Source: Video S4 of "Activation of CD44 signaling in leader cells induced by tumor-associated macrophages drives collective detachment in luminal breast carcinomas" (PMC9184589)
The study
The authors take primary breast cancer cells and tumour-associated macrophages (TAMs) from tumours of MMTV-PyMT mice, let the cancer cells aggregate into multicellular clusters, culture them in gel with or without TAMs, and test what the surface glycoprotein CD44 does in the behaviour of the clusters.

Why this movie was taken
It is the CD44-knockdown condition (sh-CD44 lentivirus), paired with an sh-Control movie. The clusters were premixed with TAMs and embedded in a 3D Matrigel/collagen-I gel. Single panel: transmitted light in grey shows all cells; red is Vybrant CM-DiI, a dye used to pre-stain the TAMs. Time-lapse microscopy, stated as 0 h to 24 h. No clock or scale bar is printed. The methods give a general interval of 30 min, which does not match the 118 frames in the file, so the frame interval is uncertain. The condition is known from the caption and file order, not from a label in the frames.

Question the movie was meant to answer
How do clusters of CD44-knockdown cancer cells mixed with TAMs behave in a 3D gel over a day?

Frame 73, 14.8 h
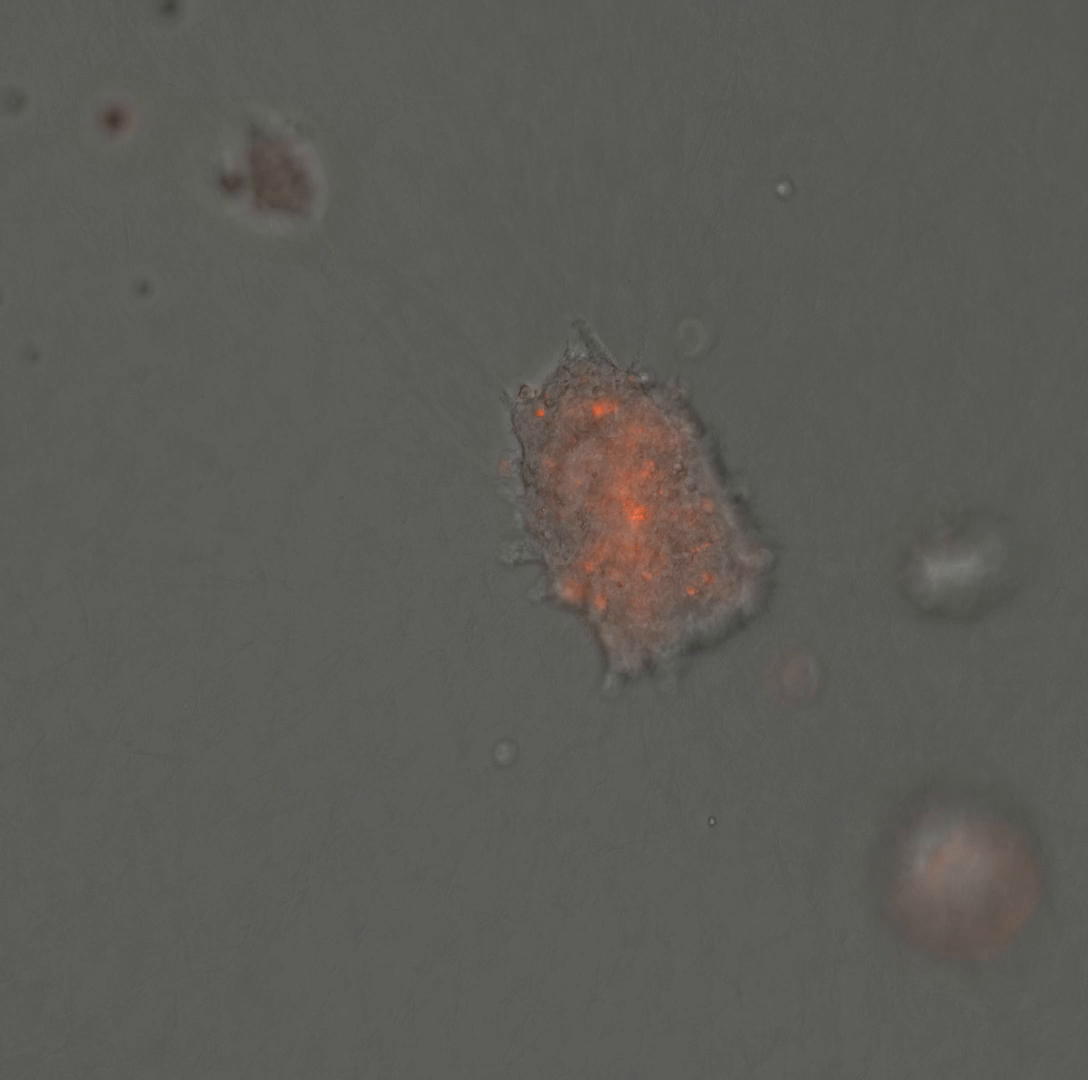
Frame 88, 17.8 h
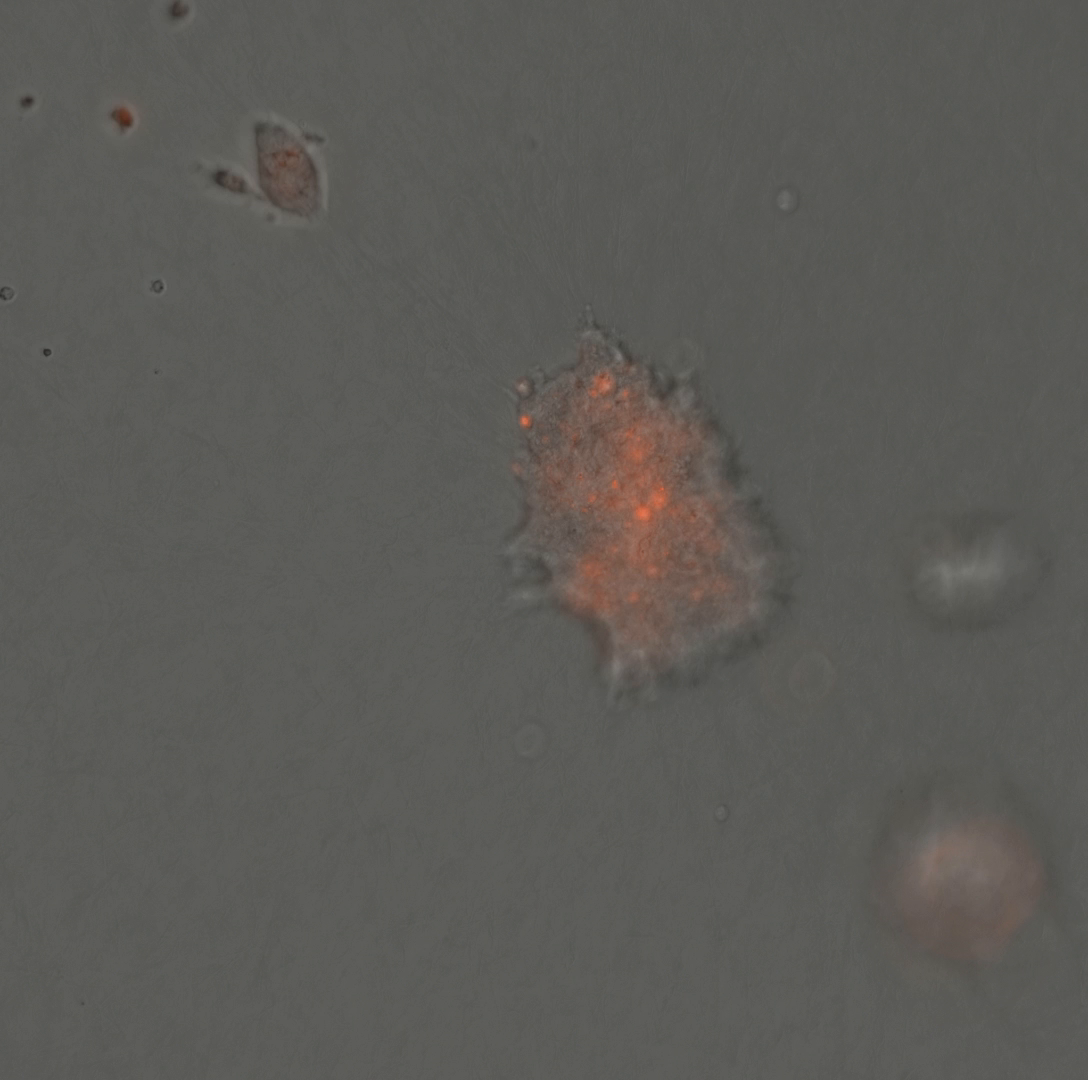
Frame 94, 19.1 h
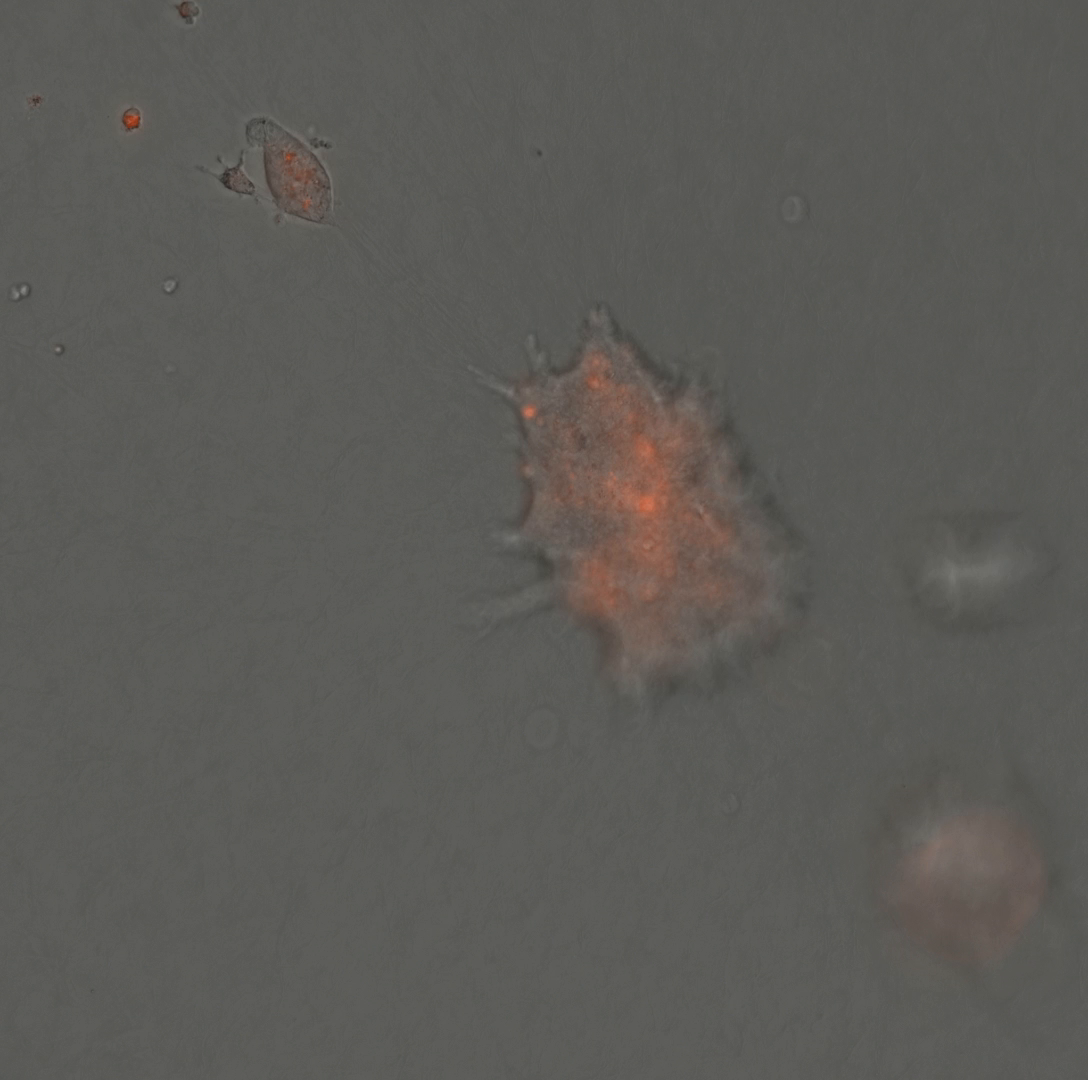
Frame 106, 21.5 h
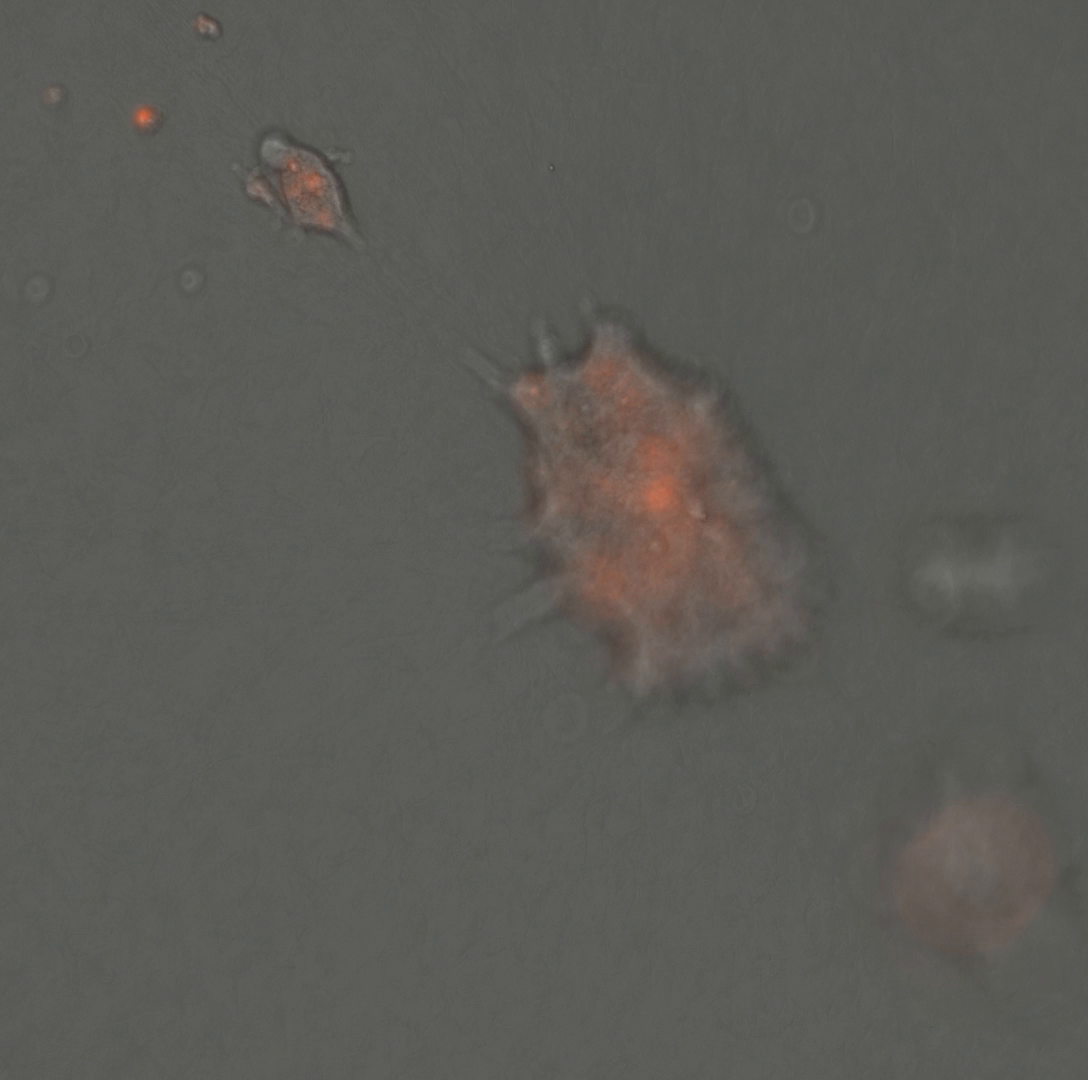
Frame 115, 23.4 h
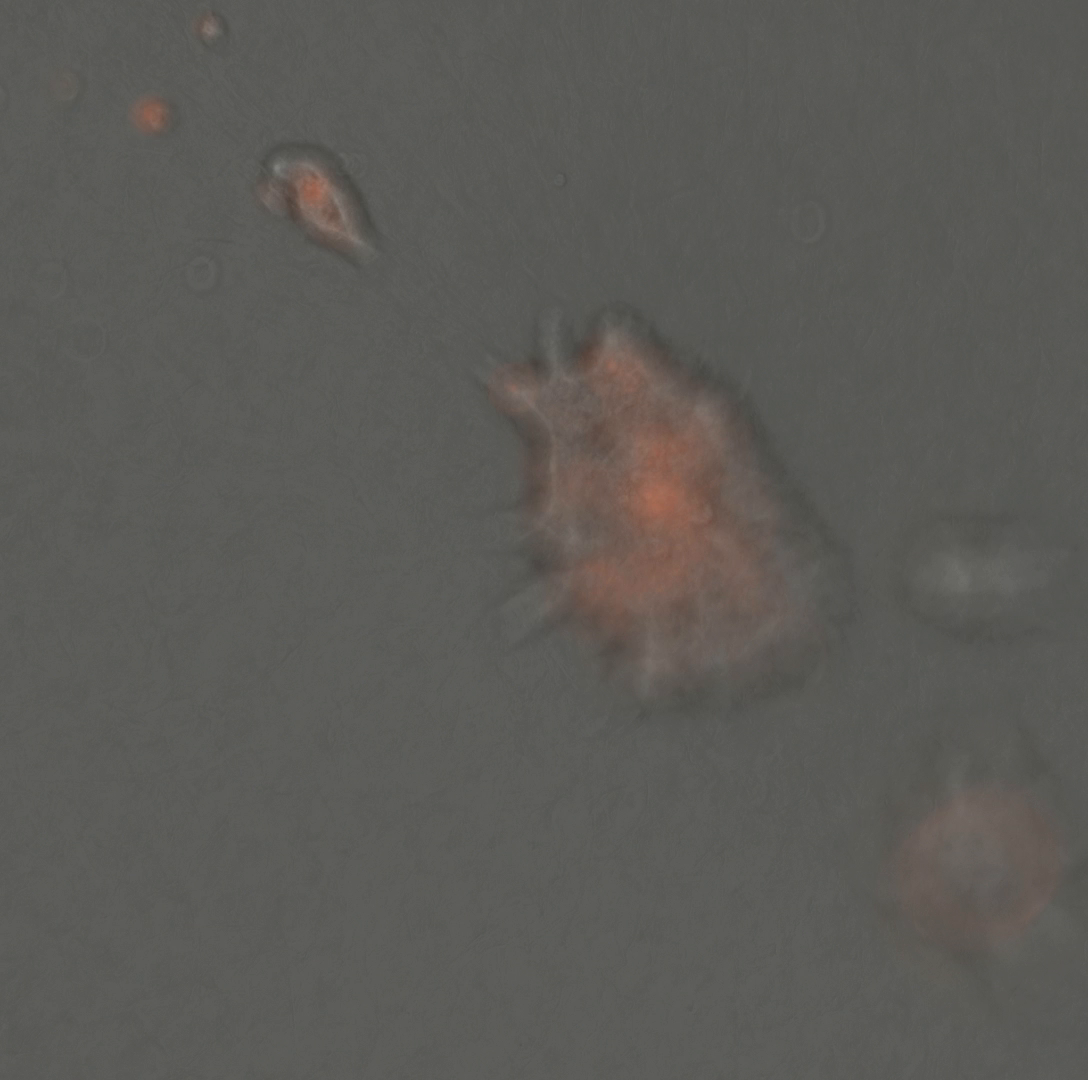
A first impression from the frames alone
A CM-DiI spot reaches the margin before the lasting corner processes and then relocates into their base. Seen: a compact bright spot is just inside the corner at about 14 h, works out to the edge by about 17-17.6 h, then shifts along the edge into the base of the corner process (19-20.5 h), and moves outward in the last two hours while the gel drifts inward. Only very fine lines or spikes are visible at the corner before it reaches the edge; the robust processes appear at 18.5-19.1 h. Inference: a macrophage may arrive first and promote or stabilise protrusion by neighbouring unlabelled cells, which is a different order from following an existing leader. A dye-filled vesicle in a cancer cell, or a spot passively moved by the protruding cell, also fits.

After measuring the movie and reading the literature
Dyed spot reaches a corner between spike bouts
In one tumour cell cluster a small red-dyed spot reached a corner after short early spikes had formed and faded but just before thick lasting spikes grew there; this happened once, and nothing shows that the spot was a macrophage or caused the spikes.

What cannot be tested comes first: the movie cannot say whether the red spot is a macrophage, at what depth it lies, or what would happen without it. The finding is one spot at one corner of one cluster.

The path is real. The movie has 40 distinct images. The spot starts about 27 px inside the visible edge at frames 67-73, reaches it near frame 85, and slides 26 px along it into a process base between 91 and 100. Gel motion runs the other way in x during the approach. After about frame 100 it is a defocus ring, so the late outward move is weak.

The order is mixed. Processes about 20-30 px long stand at the corner at frames 73-79, with texture of 2.7-2.9 against a gel-box maximum of 1.2-1.35, while the spot is still inside. They then fade to 1.5-1.7 at 85-88 as the spot arrives, and thick lasting processes appear at 91 (4.9). So the first reader is right about the lasting processes and wrong if "only very fine lines" means little stood there before. A focal shift from 88 on confounds the thickening.

Cause is not supported. Clusters without macrophages also carry spikes at 24 h in the paper's Fig. 3D, 2 of 2 stills. In the sh-Control movie the largest process is robust by frames 58-67 and a larger red body moves into it later, although small faint specks were already 11 px from its base at looser thresholds. Across 11 process sites in two clusters, 8 had no spot within 30 px at the strict threshold, but only 4 at every threshold, and just 2 of those are clean. At the studied corner the spot was already unusually near at frame 67 (12 px, nearest 4-9% of the margin), which counts against my reading.

I favour ordinary intermittent corner protrusion with a dye-bright passenger (about 60%). Stabilisation by an arriving macrophage remains possible (about 20%). CM-DiI is not proof of identity: DiI is reported to be punctate, to transfer and to persist in dead cells.

The source text and figures read do not track labelled bodies; the Fig. S4 image could not be opened. The nearest opened paper, PMC6706153, shows macrophages promoting invasion of PyVmT mammospheres and leaving with the tumour cells. What is left as new is a single timing event of low weight.

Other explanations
1. A labelled macrophage initiates the corner processes: about 5%. For: early proximity (12 px at 67). Against: TAM-free clusters spike; 4 of 11 sites have no spot within 30 px at any threshold: S3 E and SE, S4 bottom and S4 second prong. S4 bottom is out of focus and the second prong adjoins the studied corner, so 2 of 11 are clean.
2. A labelled macrophage stabilises or thickens later processes: about 20%. For: two-image lag, 85 to 91. Against: 1 event; focal shift from 88 on; no repeat in S3.
3. A labelled cell follows an existing process: about 15%. For: early processes at 73-79; in S3 the large red body moves about 120 px net, (600,419) to (698,352), into a process robust by 58-67. Against: early S4 processes faded before arrival; in S3 small specks were 11 px from the projected base at 58 at looser thresholds.
4. Focus artefact: cannot explain the path to frame 85 (compact spot), but may explain part of the apparent 82-91 fading and thickening and most of the change after 100.
5. Gel or stage drift: rejected for 67-85.
6. Dye in a cancer cell or debris: compatible with 2, 3 or the best explanation; DiI transfers and is punctate.

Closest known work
Nearest opened: PMC6706153 (passages). PyVmT mammospheres infiltrated with CellTracker-Red macrophages in Matrigel; macrophages promote invasion and both cell types leave in streams. Same: PyVmT cells and labelled macrophages in 3D. Differs: spheroids without macrophages did not invade; passages read do not time macrophage arrival against one protrusion. Left as new: only a single timing event with an unidentified spot.
PMC10494930 (opened): macrophage KIF16B/MT1-MMP supports cancer cell co-invasion; endpoint counts.
PMC6971071 (opened): macrophage-conditioned medium alone speeds protrusion of LLC1 spheroids, so contact is not needed there.
PMC10353338 (opened): DiI is punctate, transfers to unlabelled cells and persists in dead cells.
PMC5129016 (abstract only): macrophage contact induces invadopodia in tumour cells.
PMC9184589: source paper.

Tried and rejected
Lone red bodies as drift markers failed (tracks A and B wandered); gel patches used instead. Spot depth from the red mask was about 9-12 px throughout 61-94 and did not follow the visible margin. My first claim, that lasting processes start far from spots (44-80 px), did not survive projection to the mask edge and looser thresholds: S4 left mid falls to 19-18 px, left low is 16-19 px, apex 32-41 px and then 4 px, S3 NE 25 px and then 11 px, S 38 px and then 19-20 px, W 31, 23, 9 px. My first claim that the corner process is continuous from 76 to 94 was dropped after checks. Sites and lengths were chosen by eye, unblinded, 11 sites in 2 clusters; red is one focal plane, so dim or out-of-plane TAMs are missed. Back-tracking before frame 61 is unreliable.

